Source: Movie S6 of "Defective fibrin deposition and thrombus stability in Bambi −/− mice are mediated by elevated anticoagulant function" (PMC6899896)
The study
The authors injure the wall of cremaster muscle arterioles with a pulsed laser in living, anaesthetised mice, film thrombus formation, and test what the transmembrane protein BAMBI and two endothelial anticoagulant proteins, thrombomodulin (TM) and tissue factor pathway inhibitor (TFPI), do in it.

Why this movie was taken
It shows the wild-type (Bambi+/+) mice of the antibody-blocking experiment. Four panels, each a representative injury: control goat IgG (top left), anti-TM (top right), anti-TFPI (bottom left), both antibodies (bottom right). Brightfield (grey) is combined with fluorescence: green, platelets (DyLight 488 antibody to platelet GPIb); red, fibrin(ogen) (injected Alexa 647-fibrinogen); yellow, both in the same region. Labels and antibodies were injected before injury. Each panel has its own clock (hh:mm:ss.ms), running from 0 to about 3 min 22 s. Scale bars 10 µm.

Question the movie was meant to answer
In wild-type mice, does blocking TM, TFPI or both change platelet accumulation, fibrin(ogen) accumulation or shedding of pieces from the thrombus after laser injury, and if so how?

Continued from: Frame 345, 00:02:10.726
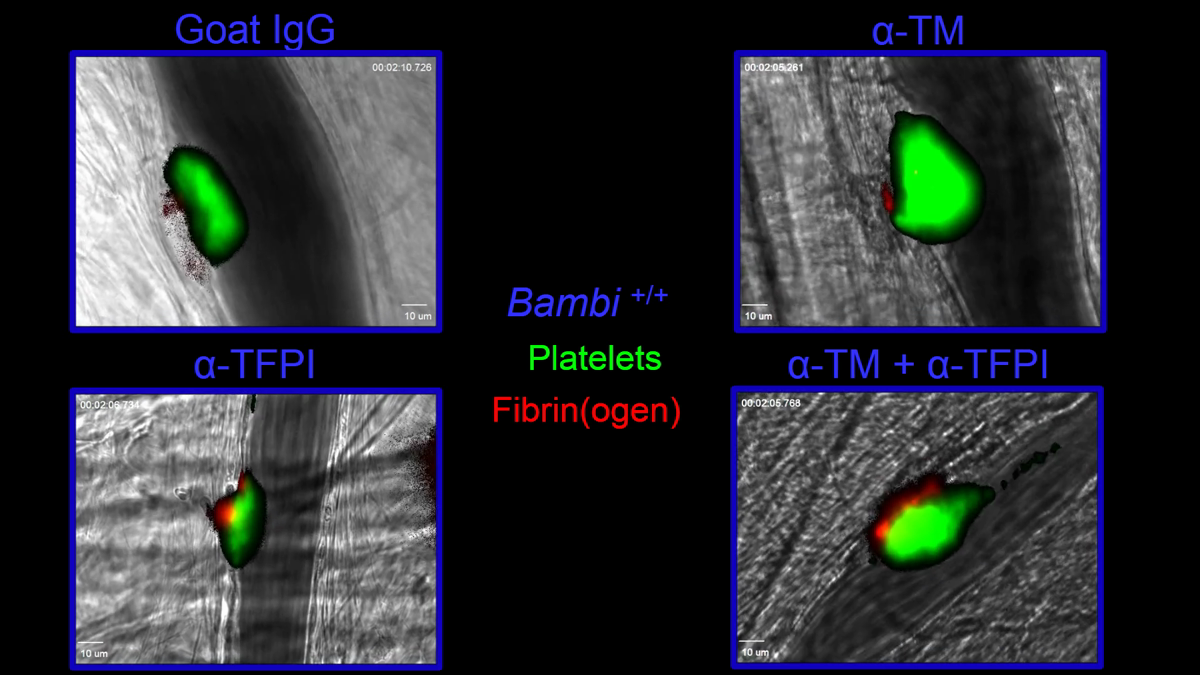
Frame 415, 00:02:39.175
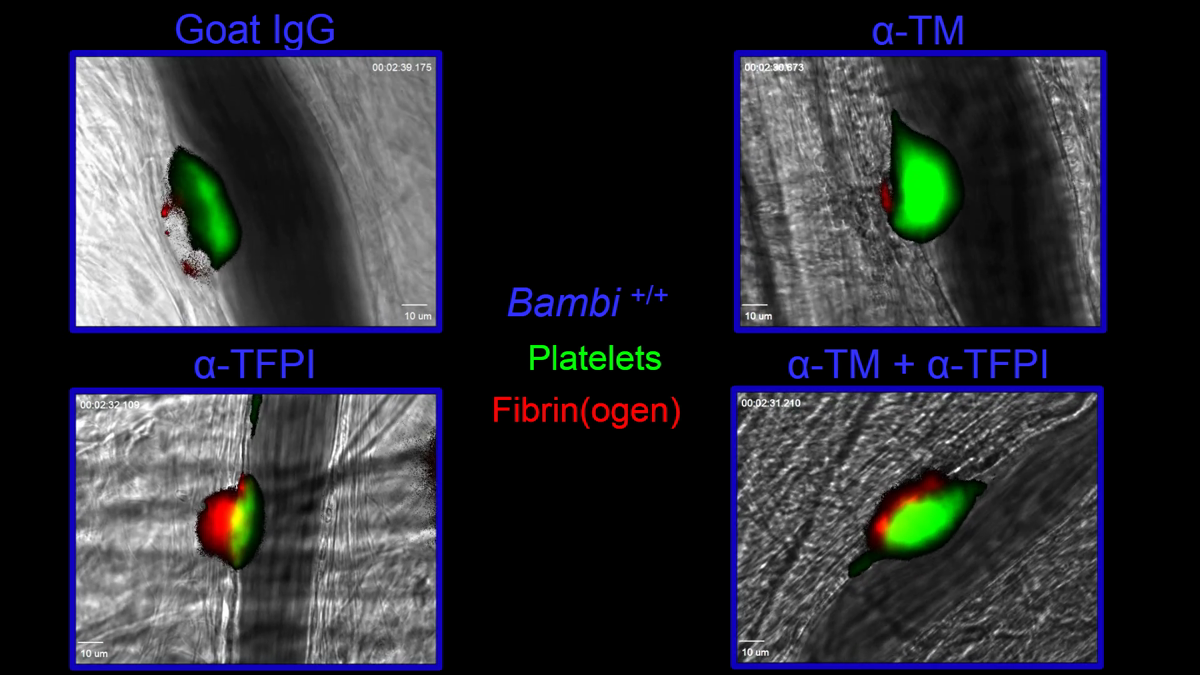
Outer platelets now cycle between recruitment and shedding, while fibrin(ogen) at the wall persists. In the anti-TM thrombus, platelets twice extend a broad lobe along the wall and lose it within about 5 s, leaving a smaller core beside an almost unchanged fibrin(ogen) patch. The control does the same without blockade: its mass develops a waist and loses the outer lobe at about 2 min 20 s, then partly regrows, though dimmer. Shear probably pulls weakly bonded platelets off at such necks. The control's fibrin(ogen) meanwhile gathers into small, discrete patches that roughly double in area.

In the anti-TFPI thrombus, fibrin(ogen) swells outward from the wall, its area nearly tripling and overtaking that of the thin platelet layer at about 2 min 20 s. Sustained tissue factor activity probably drives this, though fibrinogen leaking through the damaged wall could contribute. A platelet deposit also grows farther along that wall.

The double-antibody fibrin(ogen) band holds steady. Its chain of clumps disappears, and platelets form a new projection at the end opposite the tail, so platelet attachment is not confined to one side of the lesion.

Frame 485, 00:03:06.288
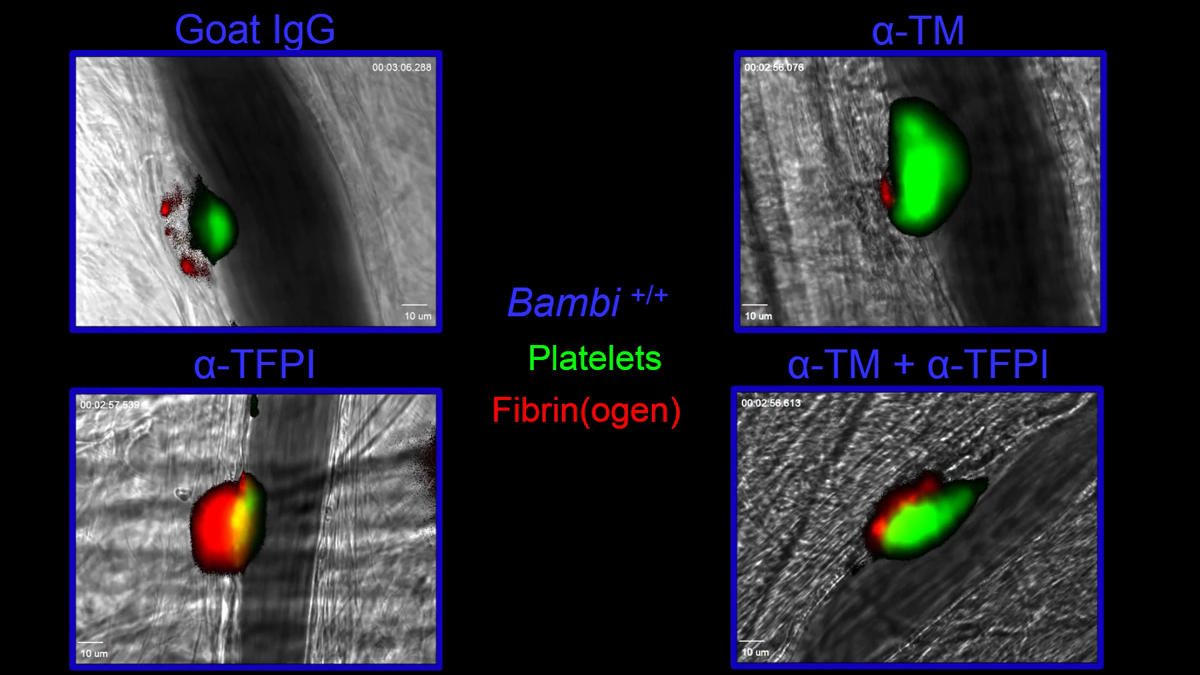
The control thrombus sheds again. Its platelets form two lobes joined by a deepening waist between about 2 min 48 s and 2 min 59 s, and about 1 s later the outer lobe is gone, leaving a small core. This repeated failure at a neck supports shear pulling off weakly bonded platelets. The fibrin(ogen) patches on the wall side nearly double in area over this interval, so coagulation continues there without securing the outer platelets.

The anti-TM thrombus loses its pointed tip but regrows, then extends a broad lobe along the wall within the last few seconds, over a nearly unchanged fibrin(ogen) patch. In the double-antibody thrombus, platelets shed or retract the newer projection while core and fibrin(ogen) band hold.

The anti-TFPI thrombus keeps adding fibrin(ogen), which now covers over twice the area of its thin platelet layer and lies largely outside the blood column, so leakage into the damaged wall remains possible. The deposit farther along shrinks. Fibrin(ogen) came earliest with both brakes blocked, but is now most extensive with TFPI blocked alone, so these single injuries show no simple additive effect.

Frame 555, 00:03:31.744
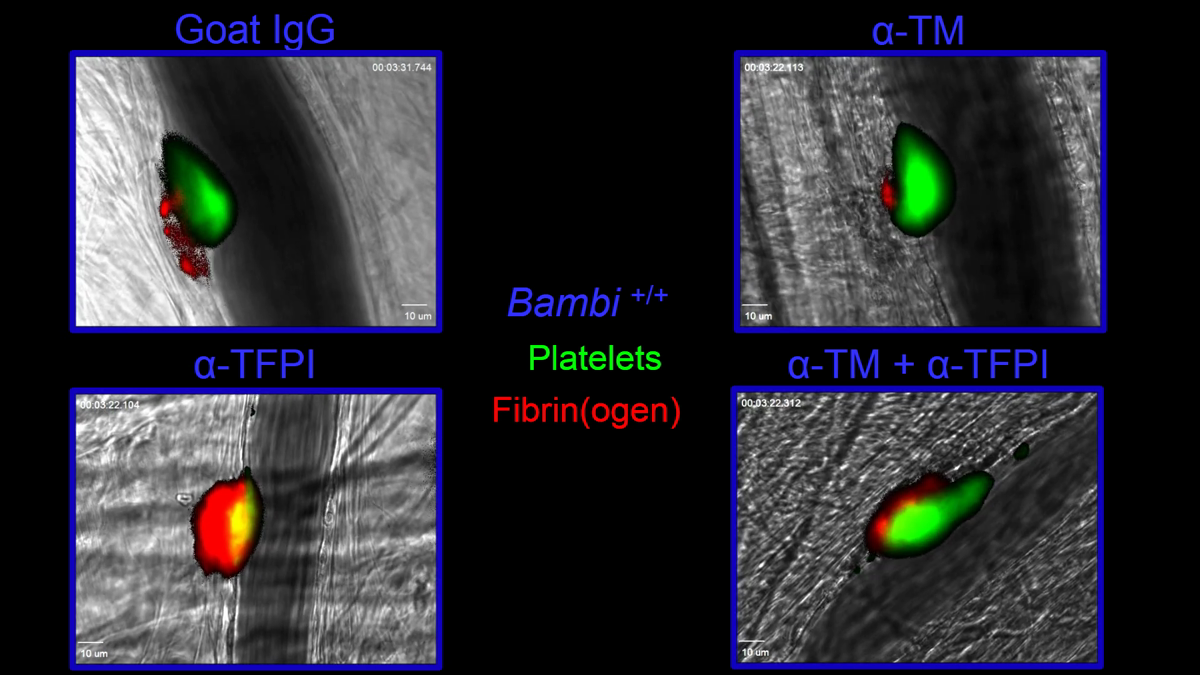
Fibrin(ogen) in the control now spreads markedly at the injured wall, while platelets above it rearrange and regrow. The separate patches brighten and partly join along the wall, together covering about three times the area they did 25 s earlier, so intact brakes only delayed coagulation at this site or kept it slow. At about 3 min 14 s the compact platelet core is replaced within about 1 s by a dimmer, elongated mass farther along the wall. Either the platelets slid, or the core embolised as new platelets bound beside it. By 3 min 32 s recruitment has made the mass larger and brighter, so the wall remains thrombogenic.

Anti-TM platelets lose the broad lobe within about 2 s, then extend and lose another tip over the steady fibrin(ogen) patch. Double-antibody platelets rebuild a projection with a clump beyond it over a steady band. Anti-TFPI fibrin(ogen) keeps increasing but more slowly, perhaps because thrombin generation is nearing balance with washout and inhibition.

Shedding and recruitment thus continue with or without blockade; single injuries cannot rank the treatments. The control clock now runs about 10 s ahead of the others, having agreed within about 1.5 s over the first minute, so later events should be timed on each vessel's own clock.

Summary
Intact endothelium keeps blood fluid partly through TFPI, which restrains the start of coagulation, and thrombomodulin, which diverts thrombin from clotting. At clock zero no vessel carries a thrombus. Laser lesions appear at about 16 s (control, anti-TM), 18.5 s (double antibody) and 26 s (anti-TFPI), and platelets aggregate at every wall by 28 s, in three vessels also briefly on the opposite wall. Shear strips loose platelets while cores consolidate. Fibrin(ogen) follows on the wall-facing side, probably where thrombin is highest. After each lesion it first becomes detectable at about 12 s with both antibodies, 31–34 s with anti-TFPI, 57 s with anti-TM (persistently from about 70 s) and 90–100 s in the control. The control thrombus embolises within about 1 s at 1 min 32 s and is half rebuilt by 2 min 11 s. Outer platelets then keep cycling between recruitment and loss, anti-TFPI fibrin(ogen) overtakes its platelets in area at about 2 min 20 s, and control fibrin(ogen) triples in the last 25 s. The control clock runs up to about 10 s ahead of the others by the end.

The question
The movie answers this partly. Fibrin(ogen) differs most. It starts earliest with both antibodies, next with anti-TFPI, then anti-TM, then control. By the end it is most extensive with anti-TFPI alone (about 900 µm²), then both antibodies (about 550), control (about 300) and anti-TM (about 75). This fits TFPI limiting fibrin(ogen) formation, but the effects are not simply additive, and blocking TM alone leaves less than the control. The onset order may also be chance: in the paper's Movie S2, a wild-type injury without these blocking antibodies shows fibrin(ogen) about 13 s after injury, as early as the double-antibody vessel here. Platelet accumulation shows no consistent increase: the largest anti-TM area (about 1,800 µm² at 2:19) is close to the control's before embolisation (about 1,600 µm² at 1:25), and anti-TFPI stays thin. Shedding occurs with and without blockade, and the largest single loss is in the control, so these panels show no increase in shedding from blockade. Areas come from displayed signal, whose scaling may differ between panels. With one injury per treatment and vessels of different calibre, replicate measurements are needed.

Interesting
First, anti-TFPI fibrin(ogen) spreads largely outside the blood column while platelets barely change. In other laser-injury work, loss of endothelial TMEM16E reduced fibrin without reducing platelets (PMC10231982), so the wall itself can drive clotting. Here tissue factor in the wall may do so, or labelled fibrinogen may leak. The separation is clear; its cause is uncertain. A fibrin-specific antibody, an inert plasma tracer and thrombin inhibition would distinguish them.

Second, the control wall sheds nearly its whole thrombus, yet regrows a bright one of about half the area within about 37 s. Retained activated platelets, von Willebrand factor or tissue factor could keep it thrombogenic. The sequence is clear, the mechanism a guess. Blocking each after embolisation, with P-selectin imaging of the remnant, would test it.

Third, outer platelets repeatedly break away, often at narrow necks, while basal fibrin(ogen) stays in place or grows. This fits a dense, fibrin-containing core beneath a loosely packed, fibrin-free shell, as described in mouse microvessels (PMC8745592). I am moderately confident, because some losses could be retraction or focus shifts. Fast confocal imaging with P-selectin labelling, downstream embolus counts and P2Y12 blockade would test it.

